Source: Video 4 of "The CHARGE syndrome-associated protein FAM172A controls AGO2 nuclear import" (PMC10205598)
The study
The authors ask how the small RNA-binding protein AGO2, which has no nuclear localization signal of its own, moves between cytoplasm and nucleus, and whether FAM172A, a protein linked to CHARGE syndrome, plays a part. They use mouse cells and patient-derived human cells.

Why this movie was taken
FAM172A has consensus-like motifs for the kinase CK2 close to its nuclear localization signal, so the authors tested CK2 inhibition. Living mouse N2a neuroblasts express AGO2 and FAM172A, each fused to one non-fluorescent half of Venus. Fluorescence (green) appears where the two halves come together (BiFC) and so reports AGO2–FAM172A complexes. Cells received the CK2 inhibitor 4,5,6,7-tetrabromobenzotriazole (20 µM, from 2 h before filming) and leptomycin B (2 ng/ml), which blocks CRM1-dependent nuclear export. Single panel, confocal. The methods state one image every 20 min for 5 h; the file has 19 frames, so exact frame timing is unsure. No clock or scale bar is visible in the supplied frames.

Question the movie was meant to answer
With nuclear export blocked and CK2 inhibited, how is the BiFC signal distributed between cytoplasm and nucleus, and does this change over time?

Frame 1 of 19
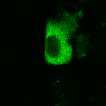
This N2a neuroblast holds its AGO2–FAM172A complexes almost entirely in the cytoplasm: the BiFC signal fills the cell body and continues more weakly into a process-like extension, while the eccentric, oval nucleus stands out as a dark compartment. The nucleus is not quite empty. Its faint signal could be a small nuclear pool or out-of-focus cytoplasm above and below it.

AGO2 carries small RNAs and is best known for silencing mRNAs in the cytoplasm, yet it also works in nuclei. Lacking its own nuclear localization signal, it may enter by binding FAM172A, which has one and could engage importins for passage through nuclear pores. CK2 phosphorylation near such signals tunes import of other cargoes, and the motifs in FAM172A suggest, without proving, the same here.

Leptomycin B blocks CRM1, so complexes that enter and normally leave by that route should build up in the nucleus. Continued exclusion despite the block would point to slow import, as expected if CK2 activity promotes entry, although cytoplasmic anchoring could look similar. Because Venus halves, once joined, rarely separate, the signal tracks where accumulated complexes reside rather than moment-to-moment binding. This single frame shows the starting distribution, not a transport rate.

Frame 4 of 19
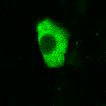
The neuroblast keeps its AGO2–FAM172A complexes in the cytoplasm while its body is actively remodelled. The nucleus stays at a little under a third of the surrounding BiFC signal, although roughly an hour has probably passed. That says little about CK2 yet: in the paper's companion movie without the inhibitor, the same pair under leptomycin B also stays out of the nucleus for about the first ten images. Entry of this pair therefore seems slow to begin even when CK2 is active. With the Venus halves it is well over 100 kDa, too large to diffuse freely through nuclear pores, so it would need carrier-mediated import.

Meanwhile, the side extension broadens, shifts and is then withdrawn, so it was a short-lived protrusion rather than a stable process. The cell body tapers and the nucleus becomes rounder, probably as actomyosin and adhesions rearrange. The cytoplasm brightens by nearly a fifth although the body's outline does not shrink. Cytoplasm returning from the extension, a change of focal plane or newly joined complexes could each contribute. The nuclear boundary stays sharp throughout, so the changing shape does not breach the barrier.

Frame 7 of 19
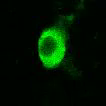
The neuroblast still keeps AGO2–FAM172A complexes out of its nucleus, probably about two hours into filming, while it pulls itself into a compact oval. A thin, faint sheet spreads from the side opposite the nucleus and is almost gone by the next image. The angular corners and short tips then retract, leaving only dim, patchy extensions beyond the body, perhaps thin processes or retraction remnants. Contracting actomyosin and loosening adhesions would explain this rounding. The intact dark nucleus shows that the cell has not reached mitotic envelope breakdown.

The BiFC signal brightens in the cytoplasm by about a tenth while the body's outline shrinks by a similar fraction and the summed signal hardly changes. That is what a rounder, thicker body holding the same complexes would give. The nuclear edge is now somewhat softer and the interior slightly brighter and speckled, at about a third of the cytoplasm, which cytoplasm overlying a rounder nucleus could produce without import. In the uninhibited companion movie the nucleus is also still dark at this image number, so the wait is not yet long enough to separate impaired import under CK2 inhibition from a normal delay or cytoplasmic retention.

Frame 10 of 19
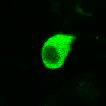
The neuroblast keeps AGO2–FAM172A complexes largely out of its nucleus through another change of shape, probably about three hours into filming. Its rounding was temporary: the cell first re-spreads, then pushes out a blunt corner opposite the nucleus, and finally contracts into a compact teardrop with a short tip. Actin-driven protrusion followed by actomyosin contraction would explain this sequence, and the cell is evidently still able to reshape itself under both drugs.

The cytoplasmic BiFC signal dims as the body spreads and brightens again as it compacts. Since joined Venus halves rarely separate, this reversal favours changing cell thickness over complexes being gained and lost. The nuclear edge, softer at the end of the last interval, sharpens again on spreading, which supports overlying cytoplasm rather than import. The nucleus ends smaller and rounder in section, with only faint speckle inside. Little net entry despite blocked CRM1 still fits impaired import, but cytoplasmic retention is not excluded.

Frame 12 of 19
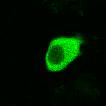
The neuroblast continues to exclude AGO2–FAM172A complexes from its nucleus, probably three hours or more into filming, while it probes its surroundings with brief protrusions. The tip opposite the nucleus first broadens into a blunt corner as a thin, tapering extension reaches out from the nuclear side. That extension is then withdrawn, and a faint fringe reappears at the opposite corner. This switching of sides suggests local bursts of actin assembly competing around the cortex, without a lasting front or neurite.

As the body spreads again, the cytoplasmic BiFC signal dims slightly and the nucleus widens into a clear oval, again as expected if the cell flattens. The nuclear interior carries a weak, fairly even haze, but it remains far below the cytoplasm and no brighter than its earlier fluctuations, so it is not evidence of import. With CRM1 blocked, the persistent contrast argues against rapid export as the reason for the dim nucleus, leaving slow import or cytoplasmic retention.

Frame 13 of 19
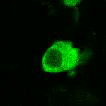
The neuroblast turns its brief, one-sided probing into protrusion at several places at once, while its AGO2–FAM172A complexes stay cytoplasmic. Within one interval the blunt corner is lost. A dimmer, presumably thinner lobe bulges beside the nucleus, a faint sheet fans out on the side away from it, and a small knob appears at the lower margin. Local actin assembly could drive the sheet, while the lobe and knob could instead be blebs, where pressure pushes out weakly anchored membrane. CK2 inhibition can promote apoptosis in other cells, but this nucleus is neither shrunken nor fragmented, so blebbing death is not supported here.

The nucleus becomes rounder and lies close to the cell edge under a thin cytoplasmic rim. Its faint speckle does not rise, so this vigorous reshaping brings no detectable import despite blocked CRM1. A second BiFC-positive cell has entered the field edge, probably by migrating, but its nucleus is not visible for comparison.

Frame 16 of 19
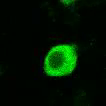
The neuroblast takes back its scattered protrusions and rounds up again, while most of its AGO2–FAM172A complexes stay cytoplasmic, probably four to five hours into filming. The lobe and knob are gone within one interval, leaving a teardrop that tapers away from the nucleus. The cell then forms a blunt corner on one flank and a faint, thin process at the end away from the nucleus, and both are lost as it contracts into a compact oval. This return to a smooth outline further weakens the case for apoptotic blebbing and suggests that cortical contraction repeatedly overcomes short-lived protrusions.

As the cell rounds, the nucleus sits more centrally and its haze climbs over the three images, from just under 0.3 of the cytoplasm to nearly 0.4, the highest so far. Overlying cytoplasm probably contributes, but the nuclear edge stays fairly sharp and earlier contractions to a similar size gave only about 0.3, so a little entry or a shifted focal plane is possible. It is far short of filling: in the companion movie without the inhibitor, the nucleus reaches about 0.8 of the cytoplasm by the same image number. The second cell recedes and reappears at the field edge, so its earlier entry may have been a shape change rather than migration.

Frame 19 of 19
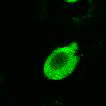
The neuroblast ends the movie, nominally at about five hours, with its AGO2–FAM172A complexes still mostly cytoplasmic. It first puts out a faint sheet beside the nucleus and a pointed corner opposite. The sheet is gone by the next image, while the corner becomes a dim lobe with a cleft beside it. Finally, the body elongates and carries a short knob. Actin-driven protrusion, or a bleb from weakened cortex, could form the knob.

The nuclear haze peaks at nearly 0.4 of the cytoplasm as the interval opens, then its centre darkens to about 0.3 as the nucleus lengthens and tilts with the body. Its edge softens, so the remaining blur again suggests overlying cytoplasm, and the late rise was not the start of filling. The cytoplasm also dims by about a tenth without spreading; bleaching, turnover or focus could do this, but the nucleus does not gain what the cytoplasm loses.

In the uninhibited companion movie the nucleus nearly matches the cytoplasm by this image number and later exceeds it. Against that, lasting exclusion here fits CK2 activity promoting entry of the pair. Cytoplasmic retention remains possible, and so do other kinases: this inhibitor also acts on PIM1 and HIPK2 at low micromolar doses (PMC3933419). One cell cannot settle the cause.

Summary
AGO2 has no nuclear localization signal, so it may enter the nucleus bound to FAM172A, which has one. CRM1 would export complexes that use its route. In this N2a neuroblast, with CK2 inhibited and CRM1 blocked, the AGO2–FAM172A complexes stay mostly cytoplasmic throughout. The nucleus has about 0.3 of the cytoplasmic signal at frames 1 to 12 (over 3 h), peaks near 0.4 at frames 16 to 17 and ends at about 0.35 at frame 19 (nominally 5 h; up to 6 h if every interval was 20 min).

The cell meanwhile withdraws its early extension, rounds by frame 7, re-spreads, and protrudes at several sites at frame 13. It rounds again around frame 16 and ends elongated, with a short knob. Actin assembly and actomyosin contraction probably drive these cycles. Between frames 4 and 12 the BiFC signal brightens on compaction and dims on spreading, which suggests changing thickness. The first brightening comes without compaction and the last dimming without spreading, so new complexes, bleaching or focus may add to it. The nucleus changes shape with the body but never fills with signal.

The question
The BiFC signal is overwhelmingly cytoplasmic from start to end. The nuclear haze drifts up slightly, mostly while the cell is compact, and its centre darkens again at frames 18 to 19. Overlying cytoplasm probably explains much of this; a small, slow entry is not excluded.

The paper's companion movies supply the comparison this one lacks. Without the inhibitor, the pair under leptomycin B is excluded for about ten images, then the nucleus climbs to about 0.9 of the cytoplasm by frame 19 and to 1.3 by the end. Early exclusion is thus uninformative, and the late frames carry the evidence. Phosphodead FAM172A also stays out of the nucleus without any inhibitor, which argues against off-target effects as the whole story. Impaired import under CK2 inhibition is the simplest reading. Cytoplasmic retention could look similar: in HCT116 cells, losing TNRC6, an AGO2 partner, sends AGO2 to the nucleus (PMC10899759). Each movie follows only one or a few cells, their frame timing is uncertain, and nothing here reports the export block in this cell.

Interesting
1. The complexes look diffuse, without persistent bright cytoplasmic puncta, although AGO2 can concentrate in P-bodies in other cells. In the companion movie with NLS-mutated FAM172A, one cell shows bright cytoplasmic dots, so the reporter can reveal granules. Here the pair may form a mostly soluble pool. Confidence is low, because resolution is poor and strong diffuse signal could hide granules. High-resolution imaging with a P-body marker, at low expression, would test this.

2. The cell repeatedly protrudes and rounds without keeping a front or neurite, most strikingly at frames 12 to 13. Reduced CK2 activity could weaken adhesion or cortical control, but cells in the companion movies without the inhibitor also reshape strongly, so N2a cells probably simply do this. Vehicle, single-drug and CK2-knockdown cells, with actin and membrane markers, would settle it and distinguish blebs from sheets.

3. The nucleus keeps a weak haze from the first frame. It could be a small resident pool or out-of-focus cytoplasm. With NLS-mutated FAM172A the nucleus is nearly empty, below a tenth of the cytoplasm, while with the wild-type protein it starts near a third. That hints that part of the haze is an import-dependent pool formed before filming, though display settings and cell shape differ. Optical sections with a nuclear marker would locate it, and photobleaching the nucleus would show whether complexes re-enter.

